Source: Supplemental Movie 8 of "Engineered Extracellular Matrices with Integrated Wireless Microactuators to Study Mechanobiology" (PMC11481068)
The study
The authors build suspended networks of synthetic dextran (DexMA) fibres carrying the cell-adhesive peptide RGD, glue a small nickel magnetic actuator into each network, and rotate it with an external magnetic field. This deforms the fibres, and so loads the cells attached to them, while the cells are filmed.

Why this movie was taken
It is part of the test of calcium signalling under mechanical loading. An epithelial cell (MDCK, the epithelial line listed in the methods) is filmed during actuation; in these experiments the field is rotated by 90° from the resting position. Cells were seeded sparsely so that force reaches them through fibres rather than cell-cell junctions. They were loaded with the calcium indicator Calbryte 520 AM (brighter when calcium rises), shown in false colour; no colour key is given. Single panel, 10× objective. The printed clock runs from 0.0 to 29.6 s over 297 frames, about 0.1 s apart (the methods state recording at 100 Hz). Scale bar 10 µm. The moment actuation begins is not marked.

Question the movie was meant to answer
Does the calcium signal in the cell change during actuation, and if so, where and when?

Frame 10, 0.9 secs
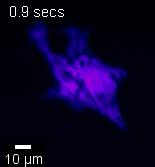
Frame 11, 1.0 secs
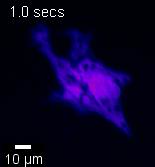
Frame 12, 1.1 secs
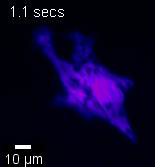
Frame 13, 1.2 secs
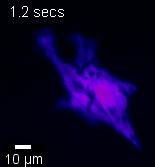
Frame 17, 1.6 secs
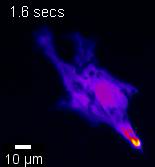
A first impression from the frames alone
Calcium appears only as the stretch ends, not progressively during it. The cell lengthens steadily from 0.0 to 1.2 s (far arm to corner about 61 to 89 µm) with no detectable Calbryte rise at the corner. The tip then switches on at about 1.3 s, within about 0.1 s of the abrupt stop, and rises severalfold by 1.4-1.6 s. A graded strain sensor should give some earlier signal. The timing fits a high strain or tension threshold (used-up membrane reserve, a tear), a response to the sudden stop, or a fixed delay after loading began. These alternatives have different biology and are confounded here. Inference from one cell.

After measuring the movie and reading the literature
Calcium waits until the cell stops stretching
In the one epithelial cell filmed, the pulled tip shows no clear calcium rise for about 1.2 seconds of stretching, then lights up within about a tenth of a second of the pull stopping; this single event cannot say whether the cause is a high stretch threshold, a delay, a small tear or the stop itself.

This rests on one cell and one stretch. The tests needed to name a cause (channel block, calcium-free medium, a membrane-impermeant dye, other speeds and angles, repeats) cannot be run on this material.

When the fibre network is rotated, the cell is carried along and drawn out towards its lower corner. The distance from nucleus to tip grows by 55% by 1.2 s, slowly at first and fastest at the end, and movement stops within one frame at about 1.23 s. The cell is already moving in the first frames, so the start of loading is not filmed.

The first reader's description of the tip holds. Its brightness stays at 21.7 +/- 0.7 from 0.4 to 1.2 s, then reads 58, 148, 198 and 223 over four frames. Light starts as a spot at the tip and works inwards. The same measurement picks up an artificial 10% ramp, and the real change over the stretch is 3 +/- 4%. Blur and focus do not explain a tenfold rise after the cell is still.

Two measurements speak against a fully silent stretch. If the tip thins as it lengthens, its corrected signal is already 1.26 at 1.2 s, just before the jump to 3.2 and 8.0. And the nucleus brightens by 12% from 0.8 s, before the tip, and goes on afterwards, while the left body and arm do not. Either may be slight early calcium or only a change of shape.

What the timing means is open. Strain, elapsed time and the stop end together. Because stretching accelerates, a tip needing high strain will naturally fire near the end; a 0.2-0.3 s delay would place the trigger at +34-39%. Sudden stops are how the device behaves in Movie 3. I favour local entry through a steep mechanical step. A small resealing tear remains a serious rival: the whole-cell signal peaks about 4.4 s after onset and fades, as in laser-wounded MCF7 cells.

The paper reports the starting pole, the rise and the spread. Its Discussion also says only cells on fibres joined to the actuator corners responded, suggesting stress elsewhere was too low to open channels, so a threshold is already the authors' thought. Its traces begin at about 1.3 s, after the stretch, and no supplementary figure legend mentions calcium. Nearest elsewhere is a critical-pressure, locally starting calcium response in fibroblasts. What remains new is small: the timing of calcium against stretch inside one cell.

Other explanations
1. Fixed delay after loading (messenger, stores, indicator kinetics), about 20%. FOR: start of loading is off camera, so the latency is unbounded; a 0.2-0.3 s delay would place the trigger at +34-39% strain. AGAINST: nothing decisive; coincidence with the stop would be chance.
2. Small membrane tear that reseals, about 20%. FOR: point-like onset at maximum stretch; whole-cell fluorescence peaks near 5.6-5.7 s, about 4.4 s after onset, then falls slowly, close to laser wounds in MCF7 cells (peak 5.5 +/- 2.3 and 6.8 +/- 4.7 s; PMC7895973). AGAINST: no visible recoil; integrated signal ends above its start (201,718 against 120,565), so no obvious net dye loss, though residual calcium could mask one.
3. Graded response hidden by thinning and an insensitive indicator, followed by regenerative release, about 8%. FOR: thinning-corrected tip up to 1.26 at 1.2 s; nuclear brightening. AGAINST: the next frames read 3.2 and 8.0, so grading alone does not give the jump.
4. Triggered by the stop itself, about 5%. FOR: stop about 1.23 s, onset about 1.26 s. AGAINST: strain peaks at the same moment; network motion in Movie 3 also halts within one to two frames, so a sudden stop is how the device behaves.
5. Artefact (blur, focus, splicing, colour scale), about 2%. AGAINST: about tenfold brightening in place over four frames after motion ended; continuous clock and frame differences; other regions do not jump.

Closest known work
Nearest: PMC11166569 (opened): fibroblasts under a force-controlled nanopipette; Piezo1-mediated calcium response appears at a critical pressure, activation is local, spread is 22.4 um/s, with a dye control for rupture. Same: thresholded local onset then spread. Differs: aspiration and indentation, fibroblasts, many cells. Left as new here: only the within-cell timing in one fibre-pulled epithelial cell.
PMC11481068 (source; opened): same cell, site, wave, and a threshold suggestion across cells; no calcium-against-stretch timing.
PMC3203865 (opened): endothelial cells near a vibrated probe in gel, 30-40% strain; local or global calcium needing outside calcium and stores. Differs: 140 Hz vibration, imaging paused around the stimulus.
PMC7895973 (opened): laser-wounded MCF7; similar time course, known wound.
PMC11217425 (abstract only): Piezo1 calcium and micropipette geometry.
PMC12118625 (abstract only): pulling E-cadherin triggers local Piezo1 flickers.

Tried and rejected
Affine least-squares tracking diverged for the left body, proximal corner and right corner; replaced by template tracking and chained optical flow. The a check peak tracker locked on the overlay, so its lengths were discarded, and its body sum is contaminated by a cropped top margin. Area-corrected fluorescence is reported but not used as proof of early calcium: noisy Jacobian, unknown thickness. Red-channel checks gave the same nuclear course and the same tip onset. Splicing, repeated frames and drift were looked for at the onset and not found. I first overlooked the Discussion's threshold remark; it is now included.

